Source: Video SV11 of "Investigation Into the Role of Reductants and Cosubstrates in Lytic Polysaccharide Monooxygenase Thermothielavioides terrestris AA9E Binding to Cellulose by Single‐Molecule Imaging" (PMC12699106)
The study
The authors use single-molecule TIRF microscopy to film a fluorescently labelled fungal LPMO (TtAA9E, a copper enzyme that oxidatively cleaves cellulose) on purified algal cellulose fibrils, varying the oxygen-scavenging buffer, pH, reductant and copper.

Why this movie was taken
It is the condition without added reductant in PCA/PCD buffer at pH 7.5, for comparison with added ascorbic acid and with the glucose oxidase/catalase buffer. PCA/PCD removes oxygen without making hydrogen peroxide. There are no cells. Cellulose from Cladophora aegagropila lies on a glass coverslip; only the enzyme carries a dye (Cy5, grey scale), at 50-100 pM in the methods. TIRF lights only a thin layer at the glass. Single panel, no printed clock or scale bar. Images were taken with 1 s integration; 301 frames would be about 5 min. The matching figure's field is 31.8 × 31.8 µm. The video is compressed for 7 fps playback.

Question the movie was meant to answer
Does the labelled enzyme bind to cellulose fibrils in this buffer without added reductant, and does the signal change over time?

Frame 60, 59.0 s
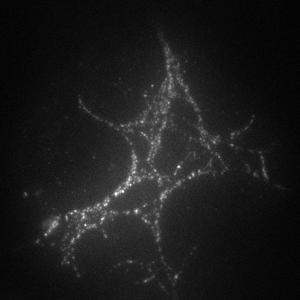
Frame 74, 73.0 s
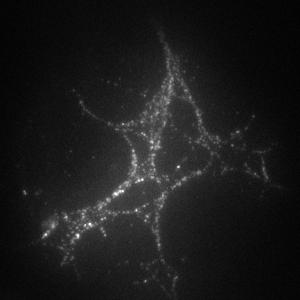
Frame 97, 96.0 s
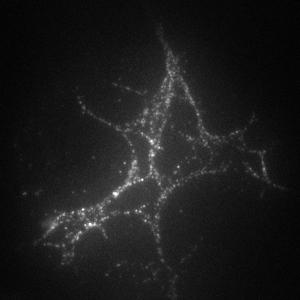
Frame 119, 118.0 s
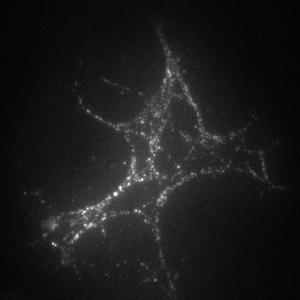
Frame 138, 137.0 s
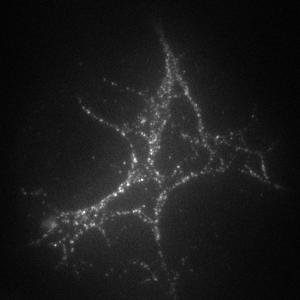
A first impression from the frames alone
One central-loop site is reoccupied again and again through the record. The notes record this site lit from 50 to 162 s, dark for about 20 s, then relit at 185 s. The close-ups also show a spot at apparently the same position at 42, 214, 224, 231-240, 291 and 300 s. Repeated return to one resolvable point suggests a preferred binding feature, such as a defect, an exposed face or a fibril crossing, rather than random sampling of a uniform fibril. A long Cy5 dark state in one durable molecule, or a tethered enzyme moving in and out of the TIRF layer, could also produce it.

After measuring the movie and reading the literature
Long-lit enzyme spot; preferred site not shown
One spot on a thin cellulose strand stays lit for most of a five-minute film, but we cannot tell enzyme molecules returning to a favoured place from dyes that last, flicker and are sometimes replaced, and none of four other films of the same fibrils clearly repeats the pattern.

The question is whether one point on a cellulose strand draws the enzyme back repeatedly, as a defect or exposed face might. What cannot be tested comes first: at one frame per second, with no record of dark states of the dye in this buffer, returns of enzyme cannot be told from flickering of the dye.

The spot is real and sits on a thin strand. It is bright from frame 51 to 162, dims, and brightens at 185. The later sightings from 200 to 258 are one continuous dim stretch, so there are fewer returns than the first reader listed; true later drop-outs are 259-270 and 281-284. Light remains in the 20 s gap, but 2 of 21 other points on the strand are as bright then, so it may be ordinary strand signal.

Position does not decide. The centre moves 0.5 px across the gap, yet 179 of 337 other long tracks move as much, and the video is resampled and pixel-locked.

The spot has several brightness levels with steps like those of control events, so two or more dyes at the peak is a fair inference. It is lit longer than any of 345 other sparse-network peaks at threshold 15, but its number of returns is unusual only at high thresholds (6 of 235 as many; 294 of 389 at a loose one). It was chosen after the fact.

Other films of the same fibrils do not clearly repeat it: 0 of 4. SV13, SV12 and SV9 show one or two events each. That is common in SV13 and SV9 but uncommon in the sparse SV12, where 2.3% of strand pixels have as many. SV10 has above-median light there, which could favour a preferred place.

In SV11 at large, short-gap returns are in excess but fall to about the cross-film level after 20 s, and its two halves share no clear pattern. That kind of test would miss a 10% hotspot share. SV9, SV12 and SV13 do show some within-film memory.

The leading account, about even odds, is a durable multi-dye spot that bleaches, blinks and is partly replaced, in line with the 1-2% very long binders the authors report. Missing Trolox in PCA/PCD is not a supported cause, since SV9 with Trolox has more short-gap returns.

A favoured feature here is neither shown nor excluded. Long events coincide between some films, including two other points on this strand, but carry-over and many comparisons weaken that. Face-level preference of LPMO is already known from AFM.

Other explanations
1. Fixed preferred cellulose feature here, about 25%. FOR: longest lit point in SV11; SV9 38-frame event at 177.90, 166.34 and SV12 17-frame event at 177.79, 166.13. In sparse SV12, having even one episode is uncommon: 2.3% of 5198 strand pixels. SV10 as above. Within-film memory in SV9 (0.21 against 0.13, none of 400 shuffles, events of 20 frames or more), SV12 (0.35 against 0.07) and SV13 (0.20 against 0.15), both at 10 frames or more. AGAINST: in SV13 and SV9 its episode count is reached by 17% and 24% of strand pixels; SV11 itself shows no clear memory; picked after the fact.
2. Independent molecules landing by chance on a crowded strand as the whole cause, about 20%. FOR: 5924 linked events in SV11; loose-threshold return number is ordinary, 294 of 389. AGAINST: at threshold 15 points 1-3 px beyond the site are lit 0 to 11 frames, against about 250 at it.
3. Tether or loose strand moving in and out of the TIRF layer, about 5%. AGAINST: step-like changes, no marked widening while bright. Not tested directly.
4. Drift, focus or repeated frames, under 1%. AGAINST: slow 0.6 px drift, brightness steady after the start, no near-identical neighbours in the series.

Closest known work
Nearest: PMC12699106 (source, opened): same enzyme and fibrils, with a 1-2% extended binding class; what is left as new is only this one site's timeline.
PMC6969433 (opened by keyword): Cel7A on the same kind of algal cellulose by the same TIRF method; its abstract gives about 15% effectively immobilised (23 title), Trolox against blinking. Differs: cellulase, GODCAT; no revisit passage found.
PMC5638905 (opened by keyword): AFM of LPMO; immobile, about 1 min residence, at least 4-fold preference for side faces. Same: surface preference. Differs: by face, not returns to one point.
PMC10824242 (opened by keyword): Cy5-Cel7A binding rates; no hotspot passage found.
PMC8010709 (opened by keyword): optical tweezers on Cel7A and CBM, suggests several binding modes; no site revisits found.
PMC8390518 and PMC13315674 appeared in searches only, not opened.

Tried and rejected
A 0.5 px centroid shift across the gap was first taken as a sign of two emitters; the control rejects this (179 of 337 tracks shift as much). A dim residue in the gap was first taken as a persisting molecule; it is not clearly above other strand points (2 of 21 as bright). Lost-versus-gained emitter distance was rejected as proof (control median 0.45 px, n=42). Isotropic pair correlation has a null that blurs events across the strand, so the along-strand tests were preferred. In a check, SV11 against SV9 and SV12 were just above the shift null (p=0.043, 0.033), SV11 against SV13 not (p=0.23). Bright neighbours were poor fiducials. Pixel correlation did not settle recording order. The SV10 video is not saturated although its published average is, but it is dense and was only measured along this strand.

